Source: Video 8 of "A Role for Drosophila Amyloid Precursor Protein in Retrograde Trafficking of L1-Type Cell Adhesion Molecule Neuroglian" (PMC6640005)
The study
The authors live-image transport in the giant fiber (GF) axons, large axons (6–8 µm diameter) of the adult fly central nervous system, and test what APPL, the fly homolog of Amyloid Precursor Protein, does in it. They alter APPL by mutation or by expressing wild-type or secretion-deficient (cleavage-defective) forms.

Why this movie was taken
It belongs to a set of three (Videos 8–10) comparing Nrg-GFP alone (control) with Nrg-GFP co-expressed with wild-type or secretion-deficient APPL, driven by R68A06-Gal4, which turns on after GF terminals form. By listed order this is probably the control, but the file does not state the genotype. Nrg-GFP (grey) labels the cell adhesion molecule Neuroglian, in vesicles and at the axonal membrane. GF axons are imaged by confocal in the cervical connective of an isolated nervous system. Single panel; printed labels put the soma to the left and the synapse to the right. Recordings were taken at 1–2 frames per second; the exact rate here and the scale are not given.

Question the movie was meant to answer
How do Nrg-GFP vesicles behave along the axon in this condition?

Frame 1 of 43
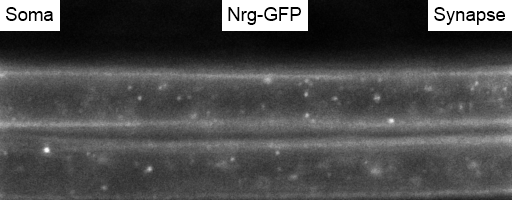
The two giant fiber axons run side by side through the cervical connective, carrying membrane cargo between cell bodies in the brain and terminals in the thoracic ganglia. Neuroglian, the fly L1-type adhesion molecule, lines both axons' membranes as paired bright edges, and a narrow dark strip separates the two neighbours. Inside each axon, Nrg-GFP also marks discrete puncta, most likely transport vesicles or endosomes too small to resolve, over a diffuse haze that probably includes out-of-focus membrane.

In axons generally, microtubules point their plus ends toward the synapse, so kinesins carry newly made Neuroglian outward while dynein returns endocytosed or degradation-bound protein to the soma. Because the driver turns on after the terminals form, this traffic should reflect maintenance of a mature axon rather than outgrowth. The experiment asks whether APPL changes how many carriers move, in which direction, and how steadily; this is probably the control, but the genotype is unstated.

At this moment both axons look intact and uniform in calibre, with puncta scattered along them and no swelling or cargo jam. A few puncta are much brighter, perhaps because they are larger carriers, hold more Neuroglian or lie in focus. A single frame cannot tell moving vesicles from stationary ones.

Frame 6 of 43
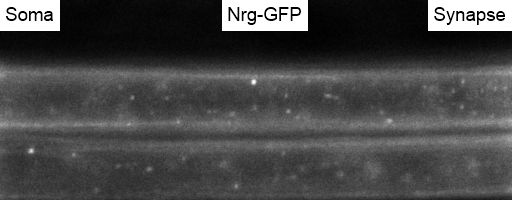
Both axons are moving Neuroglian carriers, mostly toward the soma, and the carriers travel at different speeds. In the lower axon, the brightest vesicle advances steadily somaward by roughly a third of an axon diameter, and a fainter one behind it follows and speeds up. In the upper axon, a bright carrier beneath the outer membrane also creeps somaward, brightening probably as it comes into focus. A faster carrier covers a full axon diameter, slowing as it closes on a sluggish neighbour, where the two blend into a short streak. The brighter end then lies on the soma side, so it has probably passed its neighbour, though crossed identities remain possible.

Such directed runs suggest dynein pulling endosomes or degradation-bound Neuroglian along microtubules, though the motor is not labelled. Other puncta barely shift, including one by the upper axon's inner membrane and one deep in the lower axon, so they are probably paused or tethered. One soft punctum near the upper axon's inner membrane goes the other way: it creeps toward the synapse, then quickens over about three-quarters of a diameter, as kinesin-driven delivery would look. Its last, longest step is the least secure link.

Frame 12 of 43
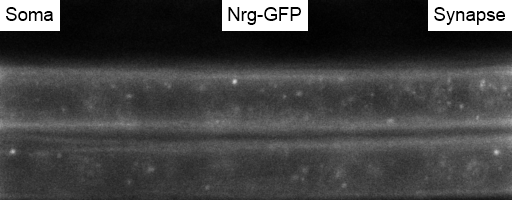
Retrograde traffic continues in both axons, with individual carriers switching between pausing, creeping and running. In the upper axon, the bright vesicle under the outer membrane waits briefly, then advances steadily somaward by about a third of an axon diameter. In the lower axon, the leading bright carrier covers a similar distance but slows toward the end. A small carrier deep in that axon goes further, and a new bright one arrives late from the synaptic side and moves faster than either. Varying motor engagement or obstacles along the microtubule could produce these differences.

The earlier streak resolves into two puncta: the brighter continues somaward and slows, while the sluggish neighbour is left behind. The meeting therefore blocked neither track, which fits one cargo passing another. The puncta by the upper axon's inner membrane and deep in the lower axon hold their positions, supporting tethering or a long pause.

Late in the interval, dim upper-axon puncta begin to step synapse-ward. One covers nearly half a diameter in two frame steps, and another, which had been drifting somaward, turns back a little. These outward steps are still short and faint. The diffuse brightening nearby may be focus drift rather than accumulation.

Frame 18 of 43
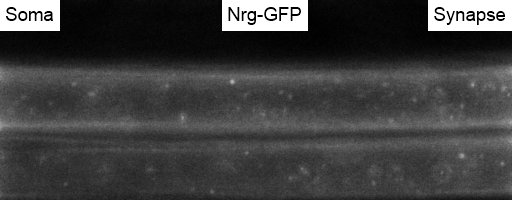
Somaward transport continues, and individual carriers now show clear stops and restarts. In the lower axon, the bright Neuroglian carrier from the synaptic side advances evenly, hesitates as a dimmer punctum appears just behind it, then accelerates, covering over half an axon diameter in all. The earlier leading vesicle exits toward the soma, and a smaller carrier beneath the inner membrane also runs that way.

In the upper axon, a deep punctum waits before making a quickening run, while a carrier near the inner membrane travels steadily somaward. That one first looks broad and ring-like, then compact, so it is probably moving into focus rather than condensing. The bright vesicle under the outer membrane has nearly stopped.

These switches fit dynein engaging and releasing microtubules, or carriers getting past local obstacles, although neither is labelled. Both long-stationary puncta remain in place while others move, so the arrests are local. Outward traffic is now followable in the middle of the upper axon: two dim carriers run toward the synapse on neighbouring paths, and one keeps going for more than a full diameter, at a pace like that of the faster somaward runs. Outward cargo here is therefore faint rather than absent, as reported for GFP-tagged Neuroglian in these axons (PMC5570280).

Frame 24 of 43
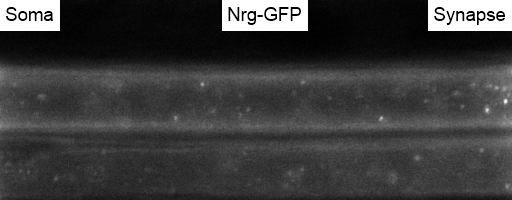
Both axons keep drawing Neuroglian carriers somaward, but brighter cargo now also moves outward. A compact, bright vesicle enters the lower axon from the soma side and runs toward the synapse for about one full axon diameter, slowing at the end, as expected for kinesin-driven delivery.

In the upper axon, the vesicle under the outer membrane had only paused: it restarts, lurches somaward, then slows. A carrier by the inner membrane covers over one diameter somaward, changing from diffuse to compact as it probably enters focus. Nearer the soma, the carrier already running along the inner membrane goes further somaward, then reverses between one frame and the next and heads back about half a diameter. Its brightness and depth stay the same and no other such punctum is nearby, so this is most likely one cargo carrying both motor types. Purified dynein and kinesin on one vesicle are enough to give such reversals (PMC10662051).

Two very bright carriers arrive from the synaptic side together; one speeds away while the other stays put, so arrest is local to a cargo or track. The lower axon's bright carrier advances nearly a full diameter, slowing midway, with a dimmer one moving steadily behind.

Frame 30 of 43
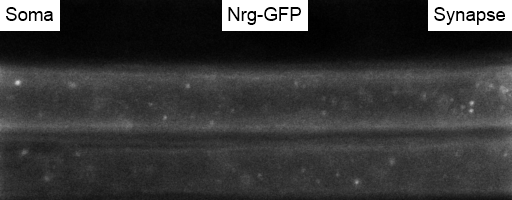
Individual Neuroglian carriers now reverse in both axons, so direction is not fixed for each cargo. Near the upper axon's inner membrane, the vesicle that had turned outward continues about half a diameter further toward the synapse, turns again beside the membrane, and runs somaward for about two-thirds of a diameter. In the lower axon, the bright outward carrier creeps on, stops, then slips back about a quarter of a diameter. Both fit opposing motors on one vesicle, with dynein and kinesin taking turns, though the motors are not labelled. Late in the interval, a very bright carrier enters the upper axon from the soma side and steps about a third of a diameter toward the synapse.

Somaward traffic still dominates. Of two bright vesicles near the synaptic end of the upper axon, one creeps about a third of a diameter while the other hesitates, then accelerates until they lie side by side. They probably ride separate microtubules, and any arrest there was brief. Ahead of them, a carrier runs more than a full diameter somaward, slowing and dimming, while the vesicle under the outer membrane merely creeps.

In the lower axon, one carrier slows to a near stop as its neighbour speeds up. Speed and direction therefore seem to be set cargo by cargo rather than by an axon-wide change.

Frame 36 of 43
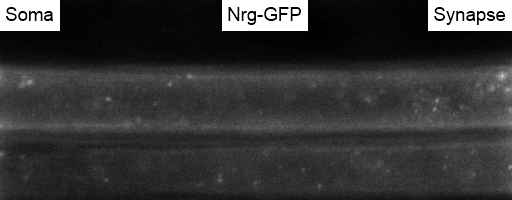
Two carriers that had been backing somaward resume outward travel, showing that Neuroglian cargo can change direction repeatedly. The lower axon's bright vesicle turns again and runs more than a full axon diameter toward the synapse, quickening as it goes. By the upper axon's inner membrane, the shuttling vesicle continues somaward, rests for about two frames, then starts outward once more.

Opposing traffic also meets in the upper axon without an obvious jam. The bright outward carrier near the soma advances another quarter of a diameter, then stalls as a dimmer somaward carrier reaches it. They overlap, then break up into a small cluster slightly closer to the soma. The outward carrier may be crowded, switching motors or being passed; I cannot tell which punctum is which afterward.

The two side-by-side vesicles at the synaptic end run somaward together for about three-quarters of a diameter, slowing late, probably on neighbouring tracks, though a physical link is possible. Behind them, a very bright carrier enters somaward near the outer membrane, while another halts and then edges back toward the synapse.

Elsewhere, the vesicle beneath the outer membrane moves about a third of a diameter, then stops. Somaward flow still dominates, and local arrests leave neighbours moving.

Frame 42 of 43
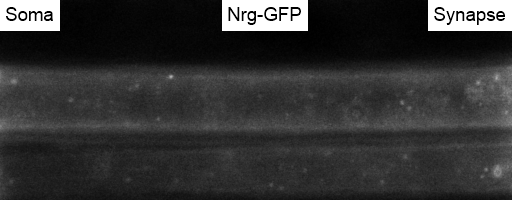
Somaward transport still dominates, but two carriers complete long outward runs. In the lower axon, the vesicle already heading for the synapse advances a further two-fifths of an axon diameter, decelerates and then stays put, arrested far from any terminal. Near the upper axon's inner membrane, the shuttling vesicle runs outward over three-quarters of a diameter, slows, then turns back for the third time towards the soma. It can be followed as the only punctum of its brightness there, so kinesin and dynein probably both act on this one cargo. Such shuttling could reflect evenly matched motors, or switching at microtubule ends.

The cluster near the soma disperses without a jam. Its smaller members leave somaward and a bright one creeps that way before nearly stopping, so outward progress did not resume there. The paired vesicles run somaward for about two-thirds of a diameter, then slow and drift apart, favouring separate tracks.

Late on, a large ring-like compartment enters the lower axon from the synaptic side and moves somaward. It may be an endosome or degradative organelle with Neuroglian in its limiting membrane, though other carriers in these axons have looked ring-like while out of focus, so this could be a bright defocused vesicle.

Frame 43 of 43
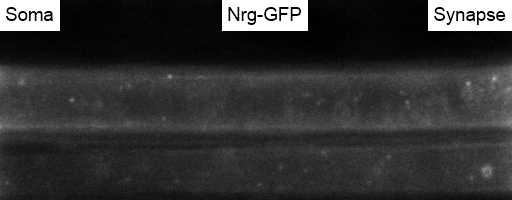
Somaward transport continues to the last frame, and the large ring-like compartment moves with it. It advances about a fifth of an axon diameter in one frame step, close to the pace of a small vesicle just ahead, so any extra size is not visibly slowing it. Its rim keeps almost the same radius since it entered, as a true endosome or degradative organelle would. However, an earlier carrier in the same axon showed a similar compact ring while passing into focus, so a bright defocused vesicle is equally possible. The other small vesicle ahead of it is no longer distinct. The ring now covers its former position, so overlap is as likely as fusion or movement away.

Elsewhere in the lower axon, several carriers step somaward by up to a quarter diameter, while a deep punctum holds still. In the upper axon, one bright carrier near the synaptic end moves somaward and its neighbour barely advances. Two puncta nearer the soma, including the shuttling vesicle, shift synapse-ward, but a single step cannot establish another reversal.

Overall, this mature axon keeps Neuroglian moving both ways, mostly somaward, with local pauses, repeated reversals of single cargoes and no visible lasting jam. Without the genotype or a comparison, this cannot reveal APPL's effect.

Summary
Mature giant fiber axons keep Neuroglian moving in vesicles between soma and synapse, probably along microtubules by kinesin and dynein, although neither is labelled. Frames 1–43 span roughly 21–43 seconds at the stated frame rates. Faster somaward carriers cover about a fifth of an axon diameter per frame, or 1.2–1.6 µm if the axon is 6–8 µm wide; this matches the fast retrograde Neuroglian reported here (1.2–1.4 µm/s, PMC5570280) if the rate was near one frame per second. Somaward carriers dominated both axons, running, creeping and pausing independently. Outward movement was present from the start: one upper-axon punctum by frame 6, then two dim runs across frames 12–18. A bright lower-axon vesicle entered from the soma side at frame 19 and ended about two and a half diameters outward by frame 39, backing up briefly around frames 27–30, then stopped. An upper-axon vesicle by the inner membrane ran somaward to frame 22, outward to 26, somaward to about 34, outward to 39, then somaward again. Another bright outward carrier stalled as it met a somaward one around frames 34–36, and that cluster dispersed without a jam. A ring-like compartment entered the lower axon at frame 41. Neither axon visibly swelled. General dimming is probably photobleaching, with some focus shift blurring the lower axon's edges.

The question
The movie answers the question partly. In this condition, Nrg-GFP vesicles move both ways, mostly toward the soma, at varied speeds, with frequent pauses and some reversals. Frames 6–24 show somaward runs and restarts best; frames 12–18 and 19–39 show the outward runs; frames 22–42 show repeated reversals of one vesicle. No lasting jam or swelling appears. The directional bias may be overstated: in these axons most outward GFP-tagged Neuroglian vesicles were found to be very faint, with only 31% of counted vesicles going outward (PMC5570280). These are tracked examples rather than counts. The genotype is unstated and there is no comparison here, so the movie cannot show what APPL does.

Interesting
First, one upper-axon vesicle reverses four times within frames 22–39, and a lower-axon vesicle backs up and then resumes its outward run. Opposing motors on one cargo could do this without a dedicated switch, as shown with purified motors (PMC10662051); microtubule ends or obstacles could also trigger turns. Confidence is high that the vesicles reverse, low on cause. Faster imaging with labelled microtubules, plus partial kinesin or dynein knockdown, would test it.

Second, some puncta stay arrested while neighbours pass; at least one in each axon stays put from the first frame to the last. They could be tethered to cortex or microtubules, or be stationary membrane domains. Confidence is high that arrest is local, low on cause. Longer recordings with labelled microtubules, or photobleaching single puncta, would distinguish these.

Third, the large ring-like compartment (frames 41–43) moves as fast as a small vesicle ahead. It may be a late endosome or autophagosome carrying Neuroglian in its limiting membrane back for degradation. Confidence is low, because an ordinary carrier in the same axon looked ring-like while coming into focus (frames 14–24). Focal stacks and two-colour imaging with Rab7, Atg8 or a lysosomal marker would test this.

